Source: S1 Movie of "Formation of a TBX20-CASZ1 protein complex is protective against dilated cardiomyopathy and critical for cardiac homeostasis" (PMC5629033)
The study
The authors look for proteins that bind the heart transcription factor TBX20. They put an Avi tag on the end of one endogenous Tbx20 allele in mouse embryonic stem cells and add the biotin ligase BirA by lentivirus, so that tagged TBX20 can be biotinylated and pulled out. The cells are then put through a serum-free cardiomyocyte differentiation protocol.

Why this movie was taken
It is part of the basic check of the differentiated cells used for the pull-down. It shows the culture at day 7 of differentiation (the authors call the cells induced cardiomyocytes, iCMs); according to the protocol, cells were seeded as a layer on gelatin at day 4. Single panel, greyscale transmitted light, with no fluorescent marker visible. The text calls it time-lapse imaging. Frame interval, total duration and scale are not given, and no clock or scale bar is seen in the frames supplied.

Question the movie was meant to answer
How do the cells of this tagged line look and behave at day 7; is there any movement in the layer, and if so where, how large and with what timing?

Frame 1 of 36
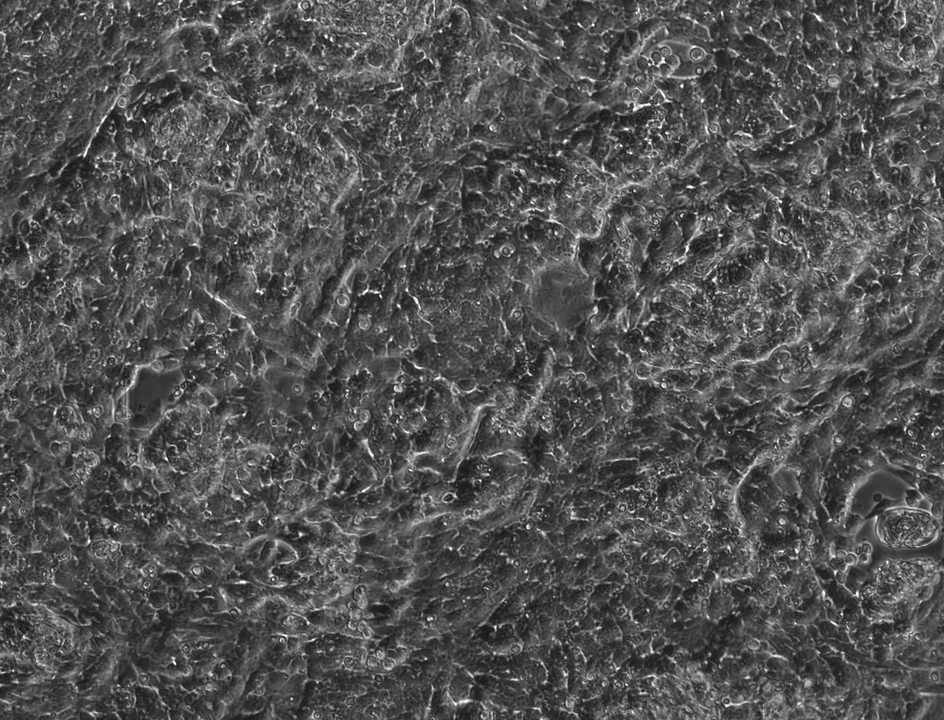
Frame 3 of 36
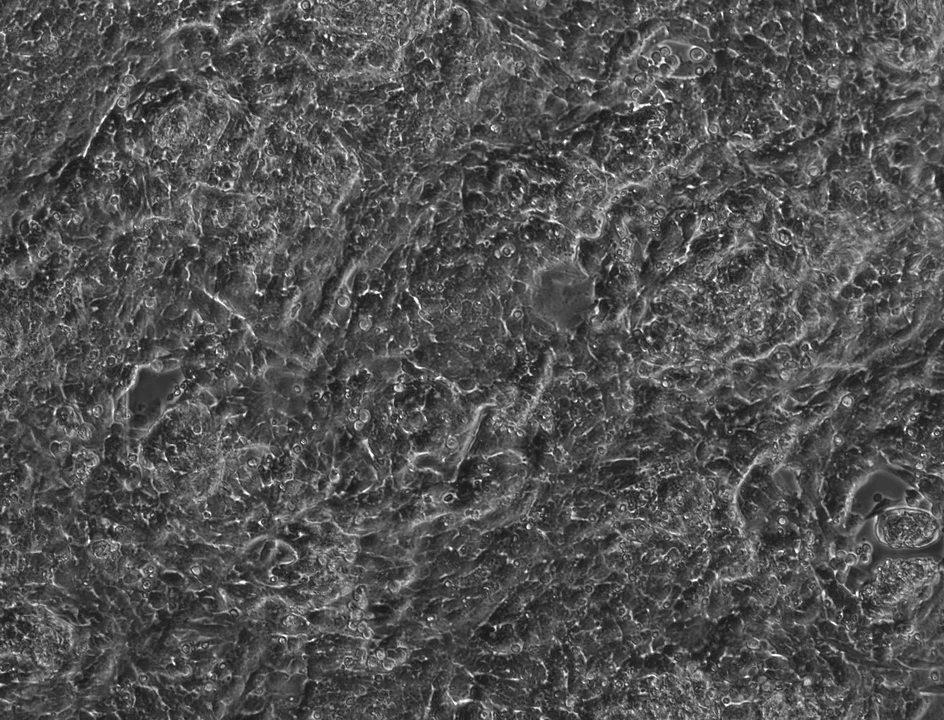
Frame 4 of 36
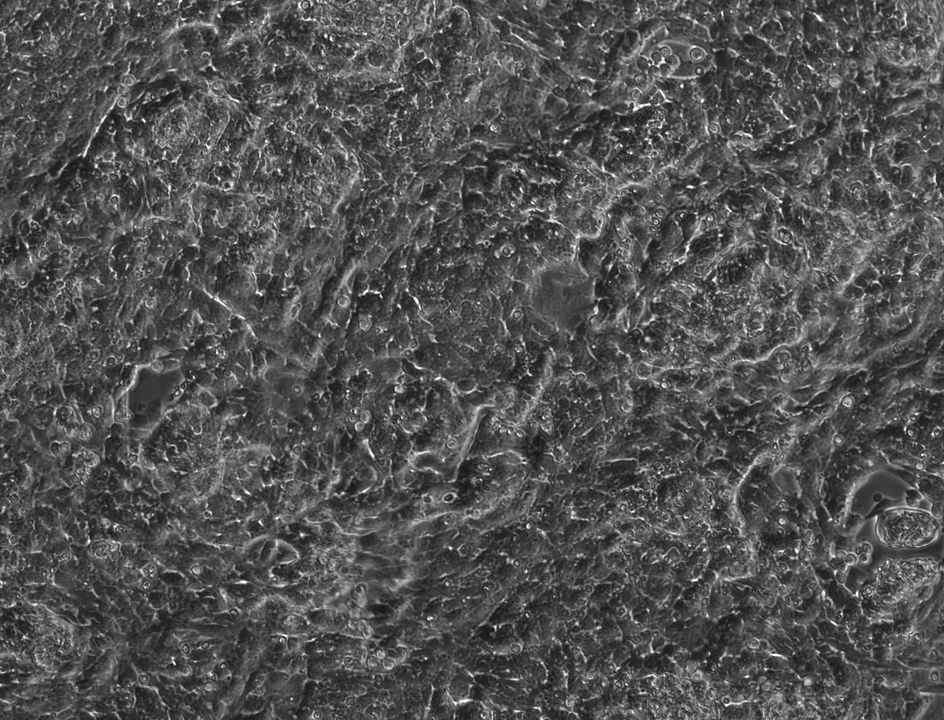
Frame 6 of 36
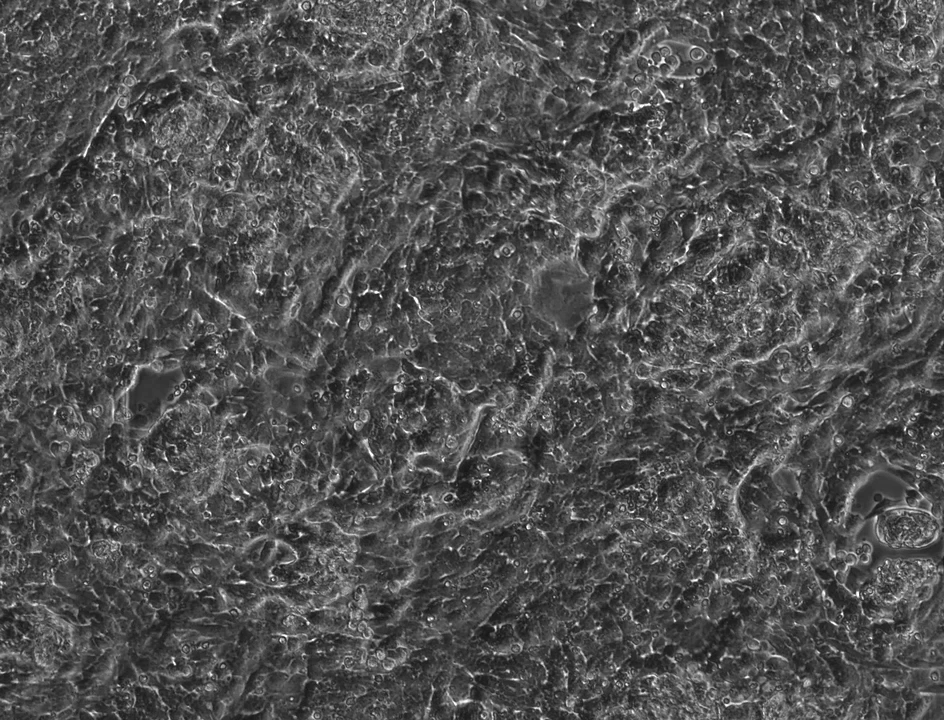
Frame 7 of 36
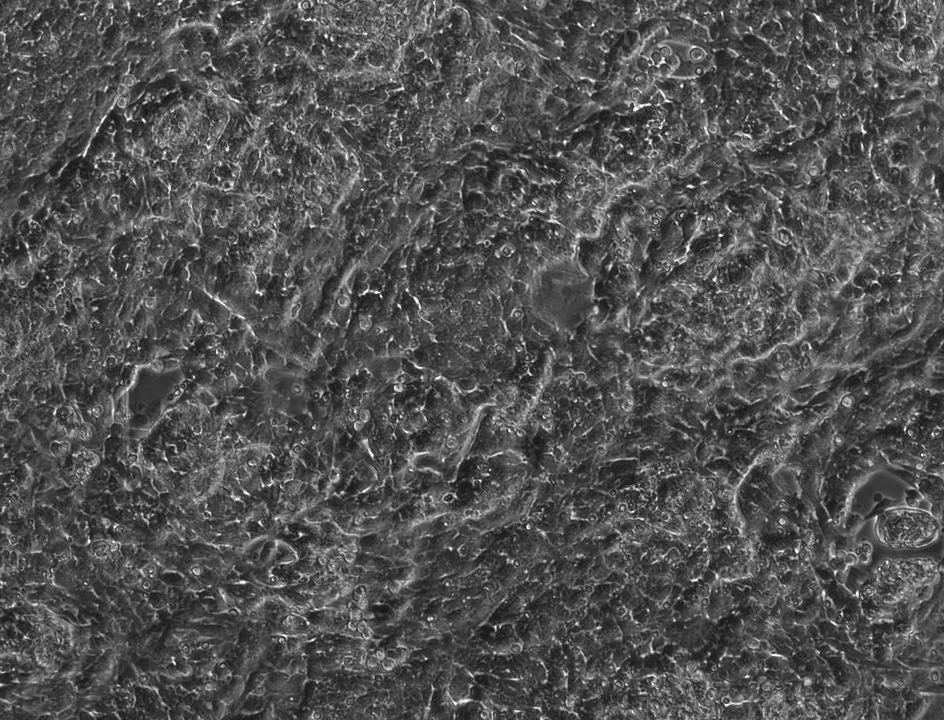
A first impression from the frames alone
Two rhythms coexist in one apparently continuous layer, and the faster one does not capture the slower. Seen: the lower-edge and lower-corner groups beat about every 3.6 frames while the main sheet repeats about every 4.4, and their relative phase slips through the movie. Established: in well-coupled cardiac tissue the faster source usually captures the rest. Inference: conduction fails across the nearly still band between them, through non-cardiac cells or sparse gap junctions, even though transmitted light shows a confluent layer. Visual confluence would then be a poor guide to electrical continuity.

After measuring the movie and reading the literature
Neighbouring heart-cell patches keep separate beating rhythms
In one movie of an apparently continuous dish of mouse stem-cell-derived heart cells, patches along the bottom edge beat about 19-21% faster than the main sheet and never take it over, while contraction within the slower sheet appears to pass once round a closed loop on each beat.

What cannot be tested comes first. There is one culture movie, no frame interval, no calcium signal and no staining of this field. The cause of any electrical gap is therefore untested, and repetition cannot be checked: the one other movie opened is an adult mouse echocardiogram and the rest are also of mice.

What is seen is clear. The layer looks confluent, but of 1041 tiles with a dominant rhythm, 876 follow the main sheet (about 4.37 frames per beat) and 155 follow faster patches along the lower edge (about 3.62-3.68 frames); only 4 lie between. Peak counting and raw-pixel fits agree. At each successive fast beat the sheet has slipped by 0.11-0.24 cycle, in 26 of 26 steps, with no locking. The first reader's numbers stand.

Two cautions apply. The sheet slows slightly through the movie, by more than its confidence interval, so the intervals are too narrow, although the gap between rhythms is several times larger than the drift. And the corner may have its own third rate, but that difference is smaller than the sheet's drift.

One rate cannot look like two in the same frames. Of low-order locked ratios, only 6:5 survives without supposing a sheet rate above one cycle per frame, and the sheet shows no grouped beats or pause.

Failure of the fast patches to capture the sheet is thus shown; failed conduction is the likely inference; weak coupling is not excluded. The 'nearly still band' is incomplete: near x = 732 both rhythms share the same tiles and their plain sum explains 96-98% of motion at 5 of 5 sites, as mechanical dragging would.

A further result may change the comparison. Around (500,370) the phase of the slow sheet advances in 12 of 12 sectors and closes at one cycle, and winds the same way in both halves and in odd and even frames. That suggests a reentrant wave. Evidence is mixed: smoothed convergence maps agreed in only 1 of 16 circles, whereas pulse-like converging tiles agreed, and the advance is stepwise from patch to patch. I hold it at 0.6.

The source paper uses the movie only to show beating. The finding is ordinary in kind: PMC5583397 describes day-7 cardiomyocyte cultures with one area beating faster than several phase-delayed centres, and reentry in monolayers is known. Joined clusters can even adopt a slower rhythm, so the 'faster captures slower' premise is not universal. In this field, visual confluence did not mean one shared rhythm.

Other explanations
1) Aliasing of one true rate: about 0.02. All regions share the same frames, so one sine frequency cannot alias to two. Integer ratios up to 7:7 leave 6:5, or 7:4 and (corner only) 7:5 with true sheet rates above 1 cycle/frame. 
2) 6:5 Wenckebach conduction, fast to slow: about 0.03. It predicts grouped intervals with a pause; the sheet's smoothed instantaneous period stays 4.25-4.5 frames and folded traces are tight. 
3) True rates higher than they appear, with order and rotation sense reversed: about 0.08; frame interval unknown. Contraction is faster than relaxation in 73% of 2150 sheet tiles and 86% of 223 bottom tiles, favouring the apparent order, but 27% of sheet tiles go the other way. 
4) Weak coupling or source-sink mismatch rather than a break: about 0.25, not separable. Slow phase deviations of about 0.04 cycle in the sheet could be weak pulling, but only 1.5 slip cycles exist. 
5) Overlapping layers in projection: about 0.1, not excluded. 
6) Camera, compression or drift artefact: about 0.01. 
For the rotation: several delayed patches or a focal wave whose delays happen to span one period: about 0.35.

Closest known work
PMC5583397 (opened, text only; Sci Rep 2017, optical flow of unlabelled iPSC cardiomyocytes): closest. Fig 8 text: at day 7 in vitro, several centres share one frequency with progressively delayed phases and another area beats at a higher frequency; early centres typically are unsynchronised, and become synchronous later even across a barrier of non-beating cells. Same: two rates in one field, faster one not capturing, delays among same-rate centres. Left as new here: mouse ES Tbx20-Avi cells, a territory map of the rates, and a possible closed phase loop. 
PMC4452796 (opened): spontaneous reentry, 255 ms period, in rat monolayers on glass (calcium). 
PMC8178324 (opened): joined cardiomyocyte clusters took a slower interval, against overdrive suppression, so 'faster captures slower' is not universal. 
PMC7210299 (opened): non-synchronous excitation of neighbouring cells after transfer of iPSC cardiomyocytes mixed with non-conducting cells. 
PMC8886216 (opened): regional synchrony maps from culture video. 
PMC3123623 (abstract only): fibroblasts linking cardiomyocyte networks. 
PMC7070090 (abstract only): spontaneous reentrant waves in hiPSC tissue rings.

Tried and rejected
Single-rate aliasing and low-order locking. Wenckebach 6:5. Common frame-timing jitter: bottom-middle phase is flat while the sheet's varies. Mutual phase pulling: too few slip cycles to test. Spectral sidelobes at +/-0.04 (36 frames) in sheet spectra near 0.27, not read as the fast rhythm. First convergence test on smoothed circles went against the rotation; rerun restricted to pulse-like converging tiles it agreed, so the evidence is mixed. Frame shuffling is not a valid null for the rotation: 17 of 40 shuffles kept a consistent winding of either sign. Two scripts crashed and were rerun.

